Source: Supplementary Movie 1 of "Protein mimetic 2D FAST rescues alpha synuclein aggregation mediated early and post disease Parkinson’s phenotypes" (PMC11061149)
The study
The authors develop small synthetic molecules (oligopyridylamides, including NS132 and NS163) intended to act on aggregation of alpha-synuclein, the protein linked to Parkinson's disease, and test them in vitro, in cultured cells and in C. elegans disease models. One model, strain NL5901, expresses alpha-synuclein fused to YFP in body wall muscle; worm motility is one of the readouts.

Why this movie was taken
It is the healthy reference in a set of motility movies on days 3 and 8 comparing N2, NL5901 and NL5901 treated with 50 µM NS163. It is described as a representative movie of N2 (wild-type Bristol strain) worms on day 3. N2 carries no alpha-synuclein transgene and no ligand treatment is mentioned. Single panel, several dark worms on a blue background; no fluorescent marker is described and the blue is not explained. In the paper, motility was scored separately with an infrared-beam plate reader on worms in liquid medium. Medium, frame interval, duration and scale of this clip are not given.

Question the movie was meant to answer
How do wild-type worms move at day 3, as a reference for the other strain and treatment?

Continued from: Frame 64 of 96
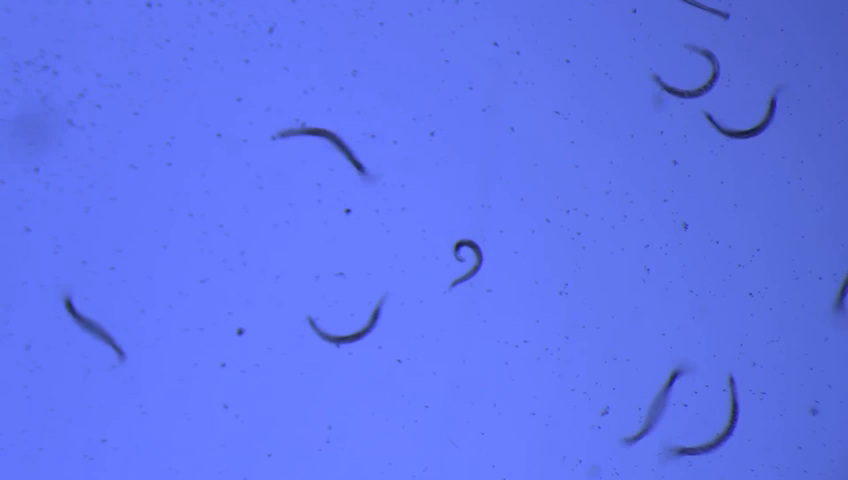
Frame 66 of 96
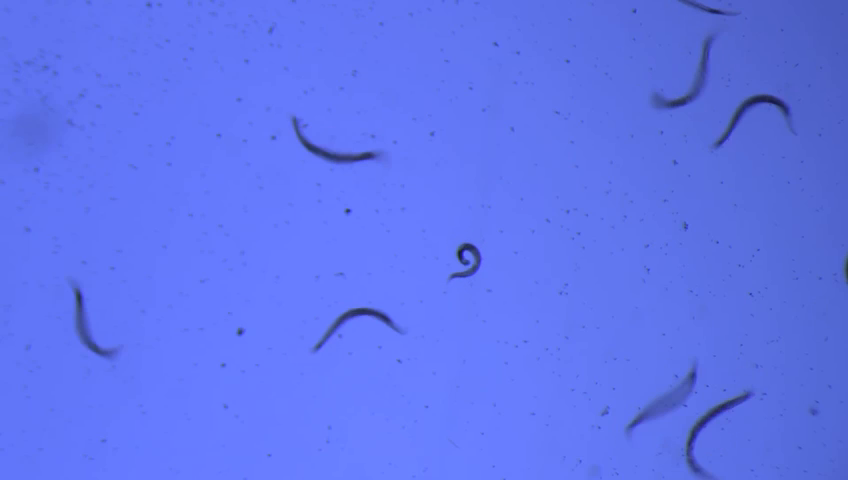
The middle worm's motor circuit commits to its second coil: the upper end tightens inside the hook while the other end begins to curve in too. Bending on the same side is therefore spreading along the body, not staying local as before.

The lower right worm goes from a C through a nearly straight S to the opposite C, again from its lower end. Although only two frames pass, the 64-65 step is a long one, and the worm had already held its previous arc since frame 63. This stroke therefore fits its usual reversal of about four frames rather than a faster rhythm.

The upper right pair falls out of step, the lower worm finishing an arch while the upper has only begun to release its C. Meanwhile the distant worm to the right of the lowest left one runs through the same U, S and arch as the lower worm, right end first. Matching phase without proximity makes coincidence likelier than coupling. The bottom-edge worm is caught mid-sweep at both ends of the interval, having passed through an arch between, a half-stroke of about three intervals.

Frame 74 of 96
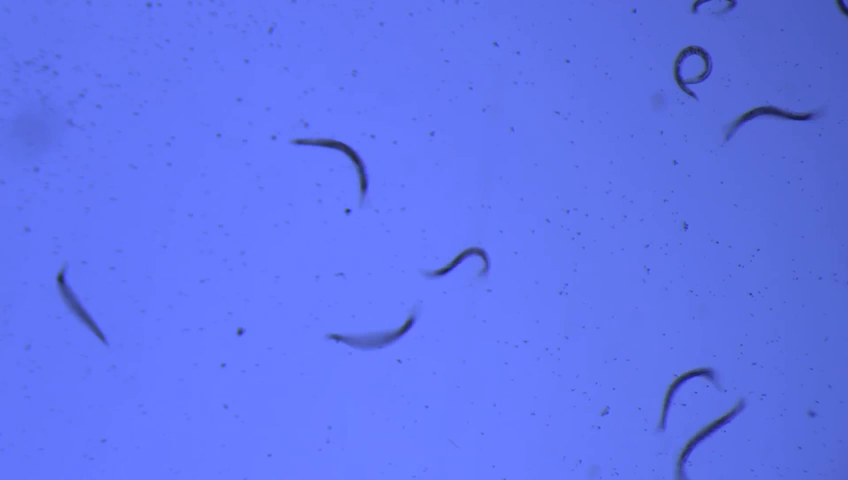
The motor circuits swap roles between swimming and coiling: the middle worm leaves its second coil as the upper worm of the upper right pair enters another. The middle worm tightens into a ring by frame 71, then opens within two frames. The inner, leading end springs outward and starts a counter-bend while the old curl survives behind it. This repeats its first escape, and the coil wound the same way round the body, relative to its leading end, as the first. Delayed switching could explain both; so could a turn made to one preferred side.

The upper pair worm passes through an S into a hook that closes into a loop and stays closed, with no visible contact. Its neighbour keeps stroking, arch to arch in about six frames, so coiling remains individual.

The lower right worm takes about four frames to turn its C into a deep opposite U, then unbends to an S, keeping its slower rhythm.

The upper left worm and the one right of the lowest left worm keep roughly five-frame cycles. The lowest left worm makes a strong bend, then a shallower one in which its projected body is about 10% shorter at frames 71-72, probably another partly out-of-plane bend.

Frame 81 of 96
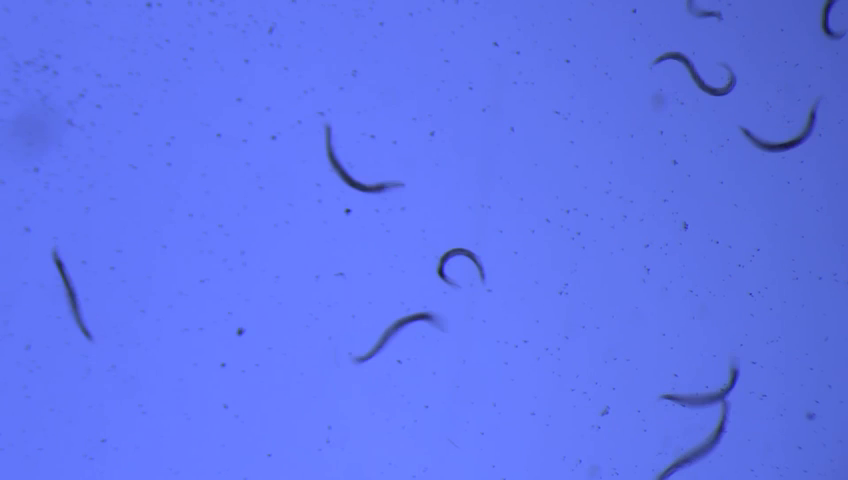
The upper worm of the upper right pair escapes its coil the way the middle worm did. Its loop stays shut to frame 77, then opens within two frames into an S, and the counter-bend deepens at its right, usually leading end while the old curl shrinks behind. Similar escapes in two animals make delayed switching, ended by opposing muscle at the front, a more general explanation.

The middle worm's counter-bend becomes only a shallow U before its left end hooks back toward the old coil's side, reaching a nearly closed C. This may be a deep stroke or another coil.

Four well-separated worms (upper left, right of the lowest left, lower worm of the upper pair and the faster lower right one) repeat similar postures about every five frames, or six intervals, one of them in opposite phase. Similar intrinsic rhythms probably explain this better than coupling. The slower lower right worm, now at the bottom edge, still needs about four frames per reversal. The lowest left worm regains a full C and reverses by frame 80, so its shallow spell was temporary.

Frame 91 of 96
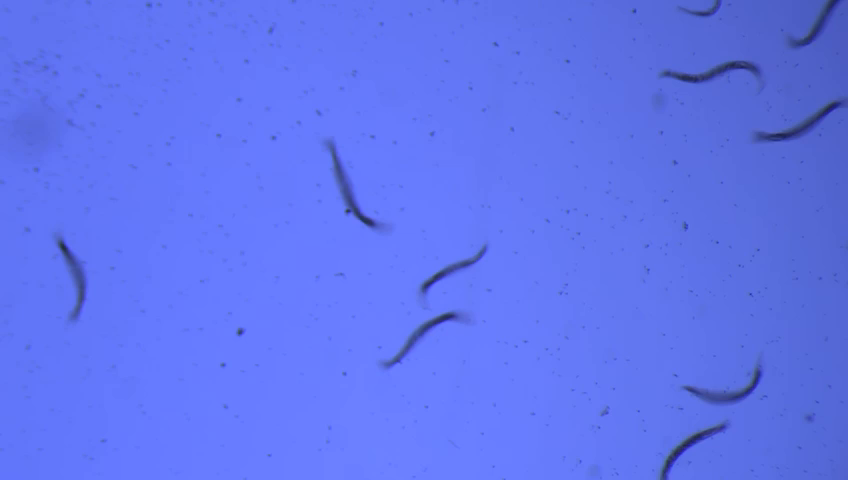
The motor circuits are running three modes side by side: steady strokes, coils and spells with little bending in the image plane. The upper left worm, the one right of the lowest left and the faster lower right worm each repeat their posture every five frames, twice over, supporting a stable intrinsic rhythm of about six intervals.

The middle worm's C was the start of a third coil: it closes into a ring by frame 84, then its left, leading end springs outward within two frames and the counter-bend becomes an S. All three of its coils wind to the same side relative to that end, as a side-biased turn would; in crawling worms, deep turns are mostly ventral [PMC5030097]. In the upper worm of the upper right pair, by contrast, the counter-bend that ended its coil overshoots into a new loop on the other side before reopening. Its "escape" was therefore incomplete, and loops on both sides weaken a ventral turn there unless the worm rolled.

Its neighbour lies nearly straight for about three frames, its projected body about 20% shorter at frame 87, and the lowest left worm is straight and 10-15% shorter at several frames from 82 to 85. Both then bend fully, so these spells are probably bends out of the focal plane rather than low motor drive. The slower lower right worm again reverses on its roughly eight-frame cycle.

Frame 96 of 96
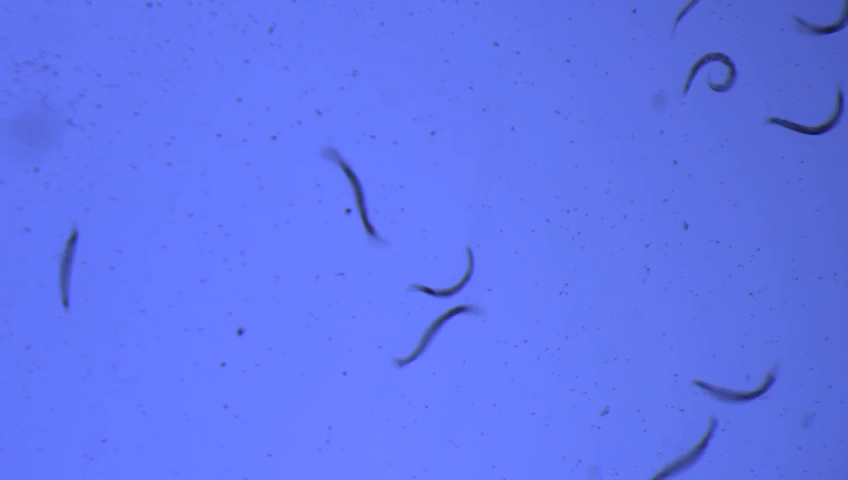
The worms' motor circuits end the clip as they began it, alternating bends strongly with individual interruptions and no common decline. The upper left worm, the one right of the lowest left and the faster lower right worm each return to the same posture after five frames, a third matching repeat that supports a stable intrinsic rhythm.

The middle worm leaves its third coil for an arch and then an opposite U, its left end leading, so swimming resumes at once. The lower worm of the upper right pair also strokes fully again, but its neighbour's right end curls into another closed loop without visible contact. The lowest left worm reverses in two frames, then flattens again with its projected body about 15% shorter, probably one more bend out of the focal plane.

The slower lower right worm takes about four frames to reverse and starts unbending within one, so a slower rhythm, rather than a prolonged hold of each arc, describes it best.

For healthy day 3 animals, the reference is therefore vigorous but variable swimming; without a frame interval, it gives no absolute bending rate.

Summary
Wild-type worms swim by bending opposite sides of the body in turn. From other work, cholinergic neurons excite muscle on one side, GABAergic neurons relax the other and are needed for fast alternation [PMC7986531], and proprioceptive feedback carries the bend tailward. Here, arcs reverse by frame 10, and from frame 14 each worm's bends repeatedly start at one usual end. The three left-hand worms advance one to two body lengths toward that end over the clip, so it is probably the head. Steady swimmers repeat a posture about every five frames. Every fifth step (4-5, 9-10 and so on) spans about two recording intervals, so their true cycle is about six intervals (5.7-6.4), and apparent flips at those steps are not fast strokes.

Interruptions are individual. The lower right worm coils near frame 27, then resumes at about eight frames (ten intervals) per cycle. The middle worm coils three times (closed near frames 36, 71 and 84), to the same side each time, and reopens with a counter-bend from its leading end. The upper worm of the upper right pair loops repeatedly and is curled again at frame 96. Several worms also flatten briefly while their projected bodies shorten by 10-20%, probably bending out of the focal plane. Vigour shows no shared decline.

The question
The movie answers it partly. Qualitatively it is clear: day 3 wild-type worms make deep, rapid, alternating whole-body bends, as in swimming, with bends passing along the body and slow net travel. Frames 1-20 show reversals, frames 46-49 propagation at even spacing, and frames 81-96 sustained rhythm. Coils (frames 27, 64-71, 96) and flattened, shortened spells (frames 23-24, 37, 53-59, 82-88) are also part of this healthy sample.

It gives no absolute bending rate, because the frame interval is unknown and uneven. About ten worms in one clip cannot define the population. It contains no NL5901 or NS163-treated worms, so it shows neither alpha-synuclein toxicity nor rescue.

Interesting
1. The middle worm's coils end with a counter-bend from its leading end (frames 36-42, 71-74, 84-91) and all wind to one side. Delayed switching to opposing muscle, or a side-biased turn, could explain this. The sequence and side are fairly certain, the mechanism is not. The upper worm of the upper right pair loops on both sides (frames 74-91), which fits a purely ventral turn poorly unless it rolled. Calcium imaging of dorsal and ventral muscle, with head and vulval markers, would test both.

2. Apparent pauses coincide with shortened bodies, most often in the lowest left worm (frames 23-24, 37, 59, 71-72, 82-85, 95-96), roughly every 12 frames. This resembles conducting, in which about 30% of wild-type swimmers intersperse left-right bends [PMC12593005]. The shortening is clear, the identity moderately likely. Side-view imaging or a vulval marker would decide. Counting these spells as lost strokes would underestimate motility.

3. Worms in the same field differ: steady swimmers keep six-interval cycles while one takes about ten and others coil. This could reflect temporary motor states or lasting individual differences. Long recordings of isolated worms could separate these, and show whether beam-break counts lump slow strokes with coiling.

